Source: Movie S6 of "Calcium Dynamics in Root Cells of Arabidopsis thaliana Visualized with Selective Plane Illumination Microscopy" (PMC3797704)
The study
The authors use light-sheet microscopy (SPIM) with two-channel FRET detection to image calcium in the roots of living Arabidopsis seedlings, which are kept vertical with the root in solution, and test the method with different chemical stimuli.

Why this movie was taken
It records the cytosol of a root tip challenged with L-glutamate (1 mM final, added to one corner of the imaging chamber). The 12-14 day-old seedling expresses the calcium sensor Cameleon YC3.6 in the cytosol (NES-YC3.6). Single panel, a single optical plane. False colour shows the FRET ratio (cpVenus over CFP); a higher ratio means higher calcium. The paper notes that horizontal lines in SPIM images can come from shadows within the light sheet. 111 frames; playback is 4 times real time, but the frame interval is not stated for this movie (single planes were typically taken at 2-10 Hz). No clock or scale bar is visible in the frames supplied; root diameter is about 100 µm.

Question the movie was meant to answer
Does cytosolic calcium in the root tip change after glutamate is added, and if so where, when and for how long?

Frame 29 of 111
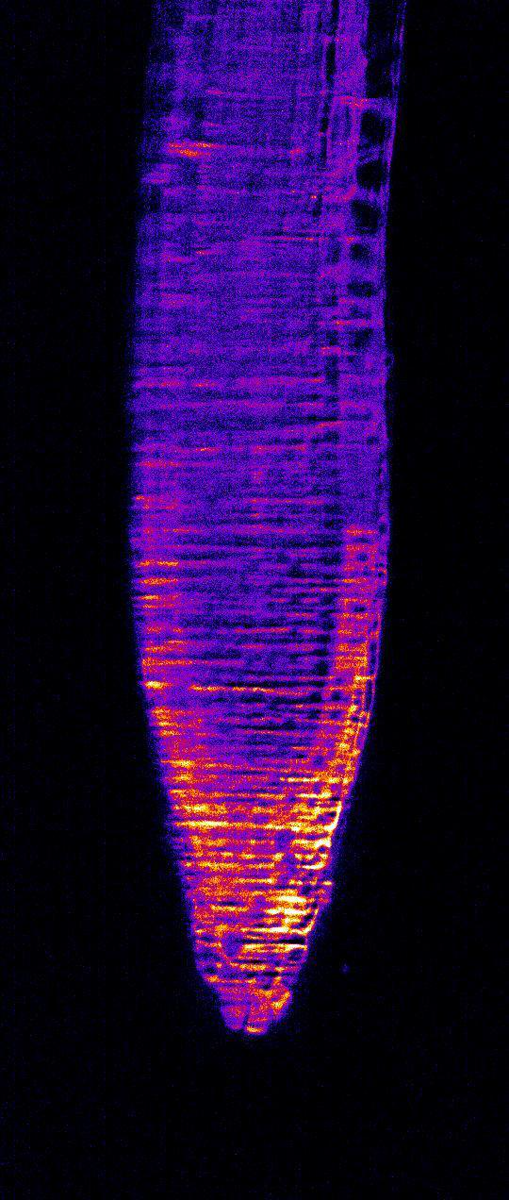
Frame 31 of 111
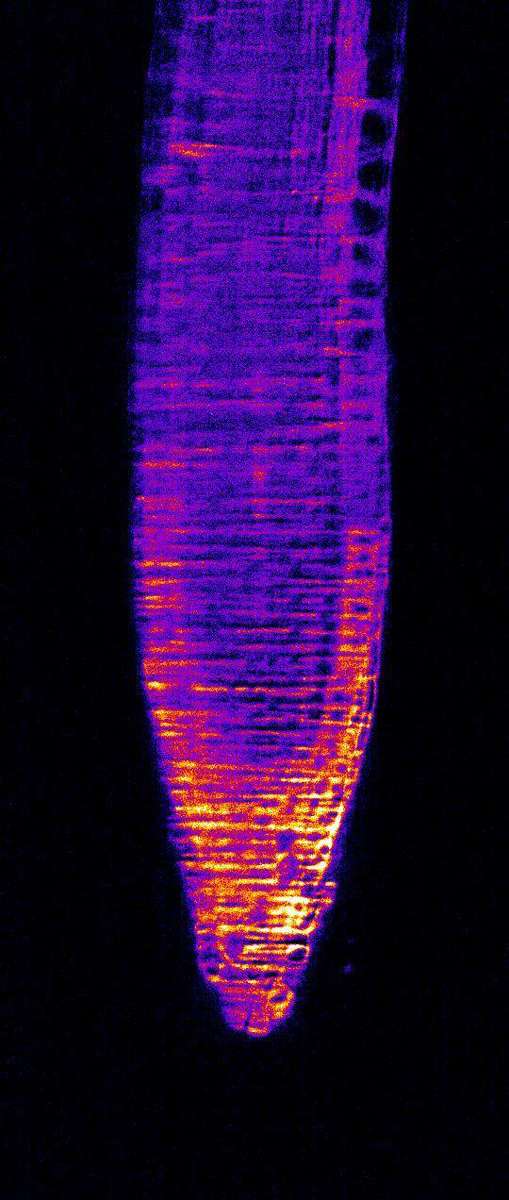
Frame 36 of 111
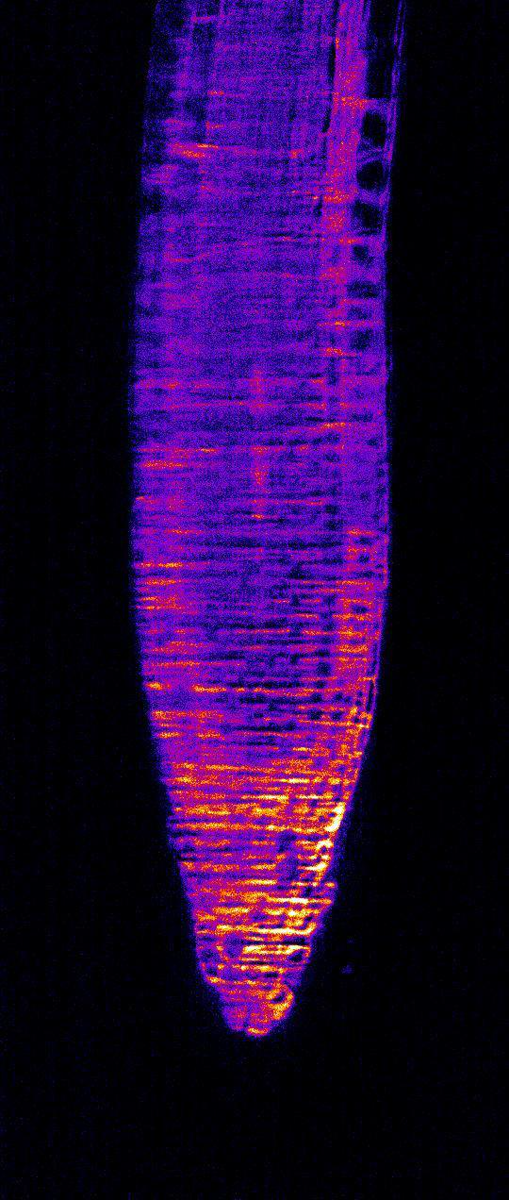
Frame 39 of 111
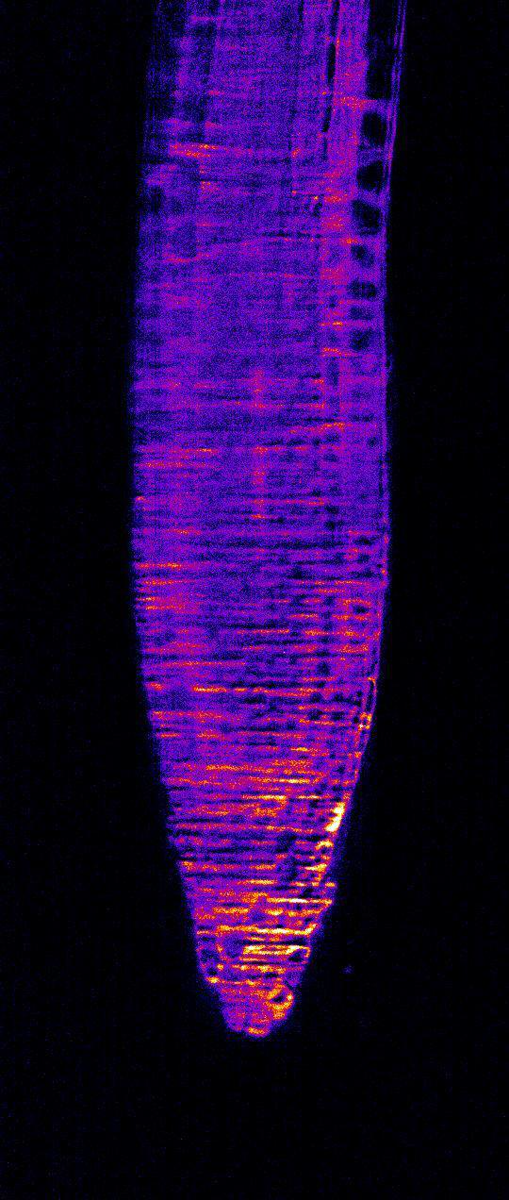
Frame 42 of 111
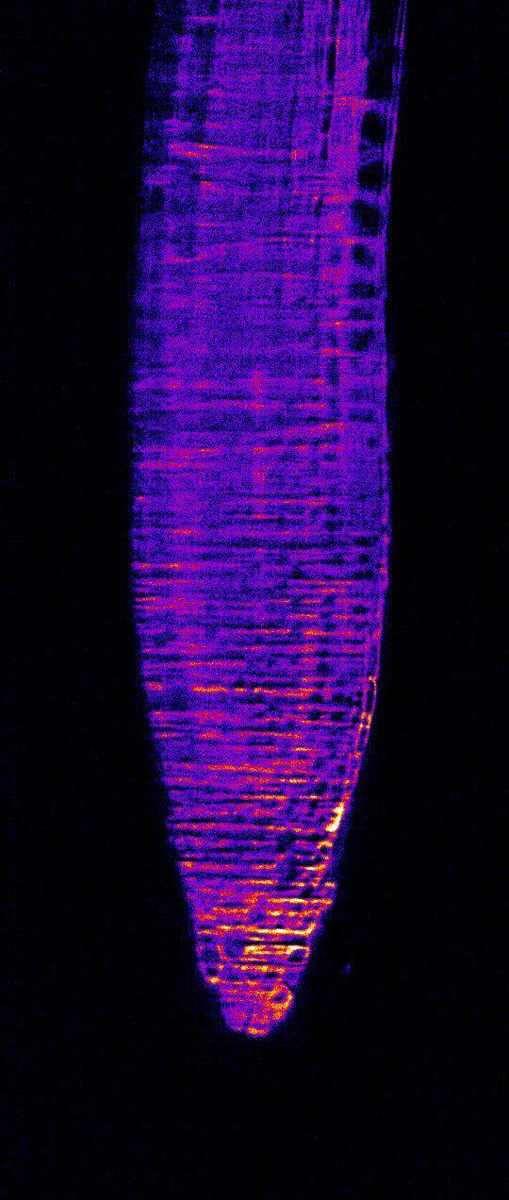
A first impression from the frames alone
Discrete core cells respond with quiet tissue between them and the surface. From about frame 29-31 a narrow longitudinal strip near the axis brightens in a few patches, then extends away from the tip while the tissue beside it stays lower. It fades between about frames 42 and 50. A signal seeping in from the surface should raise intervening layers first. Inference: a particular inner file, possibly vascular, may be more sensitive or may carry a signal lengthwise from the responding tip. The signal is weak, and its axial position means scattered light from out of plane is possible.

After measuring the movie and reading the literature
Lone inner root cells answer glutamate early
In two Arabidopsis root tips given glutamate, two or three single spots deep in the imaged slice of the root's core showed a calcium rise within a few seconds of the surface while nearly all the core tissue around them in that slice stayed close to its resting level.

Tests that could not be run come first. No glutamate z-stack, no cell-type marker and no repeat glutamate dose exist here, so the route in depth, cell identity and mechanism are untested. One test went against my earlier wording: these cells are not clearly special under ATP.

What is seen: the first reader's axial strip is real but is two separate cell-sized patches on the midline, 4-5 µm wide, with a weak third patch elsewhere. In an unbiased grid, 6 of 78 core tiles (three patches) respond to glutamate; none did before it and 1 of 78 is above threshold late. The left surface reaches half-rise at frame 27.3-27.5, the axial patches at 29.5 and 30.8, rising 25 and 20 units while the core on either side rises 2-4. Drift is below half a pixel. The second 'parallel strip' is the ordinary slow front moving inward from the surface.

A second seedling with a nuclear sensor repeats the pattern: 2 of 22 core nuclei rise by 95 and 74 units; the next is 19 and the median 2.7. All 22 respond to ATP later, so the quiet ones are not invisible. The two are, however, the highest at rest among the 16 listed, which may enlarge their change.

Under ATP the whole core responds, axis last. Patches A and B then precede 4 of 5 row neighbours each, and the glutamate and early-ATP patterns match better than all 157 shifts. But B's lower half precedes only 1 of 5, patch C shows no lead, other tiles in their column are as early, and in the nuclear root the two cells rank only about fourth and fifth to eighth of 22. I make no priming claim.

Best reading (inference, about 55%): a few inner cells are selectively sensitive to glutamate, which could reach them by diffusion within a second or two. A lengthwise vascular signal is poorly supported, because the file below and between the patches is quiet. A path through depth remains open.

The paper describes percolation and plots outer cells and averages. Its Fig 4A (7 s) and Fig 3A (15 s) show the cells without comment; Fig S2 gives only plane averages. I found no report of lone core responders. Two roots, one per sensor, make this a lead. Next: depth-resolved glutamate imaging with stele markers and repeated doses.

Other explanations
1. Signal arriving through depth (20%): responding cells in front of or behind the plane feed these cells, so in-plane flanks look skipped. Not testable: no glutamate z-stack exists in the paper (its z-series, Figs 5, 6, S8, S9, are ATP only). The 'quiet tissue between' wording holds only for the imaged plane.
2. Lengthwise signal in a vascular file from the tip (12%). For: B, A, C order under Glu. Against: the file between tip and B is silent (3 units), the A-B gap nearly so, and A and B are simultaneous under ATP (55.7 each).
3. Out-of-plane or scattered surface light (5%). For: exact midline position. Against: 4-5 µm width with discrete ends; point-like nuclei in S4; under ATP the midline peaks last although surface signal is stronger.
4. Detectability or focus: all core cells respond but these are better imaged (5%). For: the two S4 nuclei have the highest resting values of the 16 listed. Against: all 22 core nuclei respond measurably to ATP, and Glu change does not track resting level across the 22.
5. Light-sheet stripes, defocus, movement (<3%). Against: stripes are horizontal, patches isolated; drift <=0.4 px; 0 of 78 tiles before the response. Stripes do modulate brightness within B, and B keeps one tile at or above threshold-level signal late is not excluded (1 of 78 at frames 60-66).

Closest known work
Nearest: PMC3797704 (the source, opened). Same: inward percolation from the root cap and single-cell differences in amplitude and delay, shown for outer cells. Left as new: lone core responders under glutamate with most of the core around them unresponsive, and their contrast with ATP, to which the whole core responds.
PMC6943698 (opened in passages): non-synchronised single-cell calcium oscillations in roots under ATP; no discrete inner cells or glutamate skip in the passages read.
PMC11479355 (opened in passages): GLR3.3/GLR3.4 in root/phloem, GLR3.6 in leaf xylem contact cells, making vascular sensitivity plausible; no such root-tip cells in passages read.
PMC12187931 (opened in passages): wound calcium waves in roots involving GLR3.3/3.6; different stimulus.
PMC10286661 (opened, searched for stele/vascular/inner/endodermis, no match).
PMC6955363 (not in the open collection): untested.

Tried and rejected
Claim that these cells are generally 'primed', leading under ATP too: tested by unbiased tiles and nuclei and dropped; holds locally for A and B only. First S4 list picked nuclei by their glutamate response, so it was biased; replaced by nuclei chosen from resting and ATP images. Summed RGB scale used only for the first maps. Lengthwise kymograph: two isolated islands, no sloping track. Parallel strip as its own file: it follows the inward front. S9: only surface visible. S5 was read from folder other5, already present, identified by numbering and plane match to S4 (shift ~5 px). Ten literature searches (and 21 for light-sheet work) gave no report; paywalled work could have been missed.

